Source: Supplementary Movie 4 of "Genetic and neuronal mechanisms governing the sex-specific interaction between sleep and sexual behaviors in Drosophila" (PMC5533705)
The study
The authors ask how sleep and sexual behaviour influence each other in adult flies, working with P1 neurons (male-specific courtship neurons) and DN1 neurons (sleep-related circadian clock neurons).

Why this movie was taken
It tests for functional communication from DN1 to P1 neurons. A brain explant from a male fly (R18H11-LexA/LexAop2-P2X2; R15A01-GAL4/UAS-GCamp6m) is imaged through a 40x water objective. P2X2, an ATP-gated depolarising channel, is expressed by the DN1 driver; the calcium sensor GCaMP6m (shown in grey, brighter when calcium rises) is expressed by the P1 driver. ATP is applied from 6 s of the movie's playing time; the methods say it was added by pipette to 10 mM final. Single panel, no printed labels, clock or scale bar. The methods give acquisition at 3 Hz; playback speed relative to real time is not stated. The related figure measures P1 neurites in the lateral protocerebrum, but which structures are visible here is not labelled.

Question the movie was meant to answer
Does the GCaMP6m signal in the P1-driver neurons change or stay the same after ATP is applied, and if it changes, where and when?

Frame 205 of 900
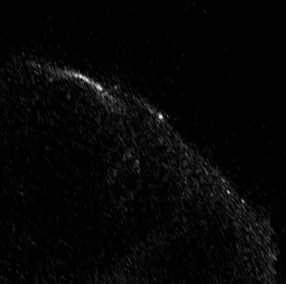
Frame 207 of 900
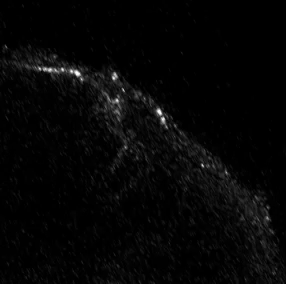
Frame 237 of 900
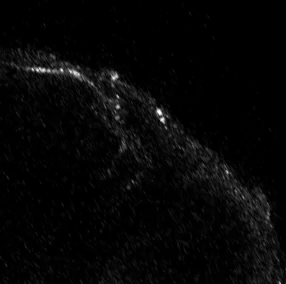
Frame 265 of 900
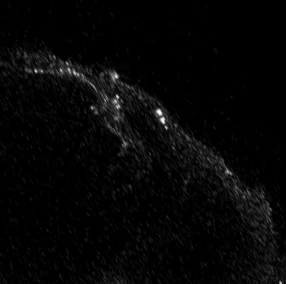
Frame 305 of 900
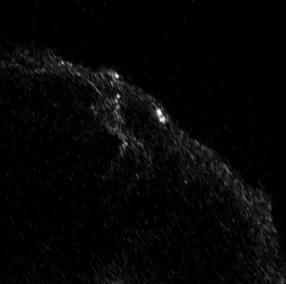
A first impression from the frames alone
GCaMP6m peaks travel slowly and in order along the arbor. Seen: the arch peaks first (near frame 229), then the bead cluster (near 271), the branch point (near 309) and the outer curve (about 335-370). Each then recovers, while the nearby rim changes little. Inference: if each frame is one 3 Hz acquisition, the sequence takes about 35-50 s, far too slow for conducted spikes. It could reflect slow peptide or metabotropic input from DN1 cells, ATP reaching successive DN1 fibres, or internal calcium release spreading along neurites. The strongest rival is slow focus drift along an oblique arbor, which gives the same order.

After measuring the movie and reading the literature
Ordered brightening mixes focus shift with uneven calcium
In one fly brain given ATP, parts of a labelled arbor reach peak brightness one after another over about 45 seconds, but the brain was moving through focus during the first half, so only the later part (near end fading while the outer curve brightens) looks like calcium, and a travelling signal is not shown.

What cannot be tested comes first: this is one brain, imaged in one plane, with no calcium-insensitive marker; no other movie of the paper shows this arbor (0 of 3).

In the explant, ATP should depolarise DN1 clock neurons while calcium is watched in P1-driver cells. The reader saw an arch, a bead cluster, a branch point and an outer curve peak in turn. That order is in the pixels: near frames 227, 269, 301-317 and 335-363. Bead-cluster blobs agree in 8 of 8 and outer-curve blobs in 3 of 3, but 2 of 2 tip blobs beyond the curve do not. At 3 Hz the sequence spans about 45 s.

It cannot be taken at face value. At frames 171-206 the brain leaves the plane, then snaps back between 205 and 207, hiding the start of the response. The new plane is unstable. Mean rim brightness hardly changes, but rim texture beside the arch falls to 0.80, 0.49 and 0.16 of its frame-207 likeness by 227, 247 and 267, while the arch fades and its centreline slides 3-4 pixels. The arch-to-bead step is therefore confounded with focus.

From 267 to 317 the rim is steadier (0.83-0.87). Here 18 of 19 arch and bead blobs fall and 3 of 3 outer-curve blobs rise by 60-68%; the two branch blobs are flat. At rim similarity of 0.8 or more, ordinary drift elsewhere in the movie gave an equally large spread in 0 of 305 window pairs. Against this, 10 of 643 late pairs with poorer similarity did, and the plane loss itself produced opposite changes as large. So focus remains a live rival at about 30%. I favour, at about 60%, real calcium with unequal time courses plus a focal shift. Unequal kinetics in different fibres or compartments is enough; conduction along a neurite, peptide delay or internal release is untested.

The paper reports the rise (Fig. 6d-f) as one ROI per brain. Its no-P2X2 mean dips and partly recovers in the first half minute, which I infer reflects non-calcium disturbance. Fig. 5 and the supplement text add no timing. A later P1/P2X2 study averaged eight slices, and axial shifts are a known source of false signals. What is left as new is modest: regional timing in one brain. Travelling signal: about 8%. A red marker or volume imaging in this genotype would decide.

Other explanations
(a) Focus drift along an oblique arbor explains the whole order: about 30%. For: plane reset at 171-206; rim texture beside the arch falls to 0.16 as the arch falls 35-65% (207 to 267); centreline shifts 3-4 px; pattern along the arch changes rather than scaling (profile correlation 0.63 by 247); plane loss alone gives opposite changes in this movie; the no-P2X2 mean in Fig. 6e dips and partly recovers in the first half minute. Against: 0 of 305 window pairs with rim correlation 0.8 or more match the 267-317 spread.
(b) A travelling process (internal release spreading, or ATP/peptide reaching successive fibres): about 8%. For: ordered peaks from arch to outer curve. Against: onset hidden, early half confounded, 2 of 2 tip blobs out of order, branch blobs flat at 267-317, no mechanism test.
(c) Bleaching or display scaling: about 1%; neither lowers one region while raising another.
(d) ATP acting without P2X2: about 1%; Fig. 6f control shows little rise.

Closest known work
Nearest: PMC5533705 (source, opened): same genotype and ATP-evoked rise, reduced to one ROI; what is left is the region-by-region timing in one brain. PMC7609064 (opened): P2X2 in P1 neurons, ATP perfusion, GCaMP6m in DA-PB neurons, eight slices every 5 s averaged and bleach-corrected; different target and direction, no sequence in passages read. PMC7318612 (opened): axial shifts of several microns change the brightness of small structures and need correction; same artefact, mouse. PMC6664352 (abstract only): calcium differs in space and time between soma, axon and dendrite. PMC4980486 (abstract only): slow IP3-receptor waves between wing-disc cells, not along neurites.

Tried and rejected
Onset order: unreadable because of plane loss at 171-206. Mean rim brightness as focus control: insensitive; rim texture used instead, which does detect the known plane loss (about 0.1 or below at 161 to 181). Arch Gaussian fits at x=62-72 and some late fits diverged and were ignored. Pure focus for 267-317: not matched at similar rim correlation, but matched at poorer correlation and in the plane-loss excursion. Branch rise of 11-14%: seen in path averages but not in 2 blobs, so not relied on. Slow change also occurs with a stable rim: 1 to 121 gave -4 to -30% at 0.88-0.97. Movie 2 as replicate: other cells, wide-field background dominates. Speed in micrometres: no scale bar. A corrected count: the earlier draft said ten searches; there were eight.

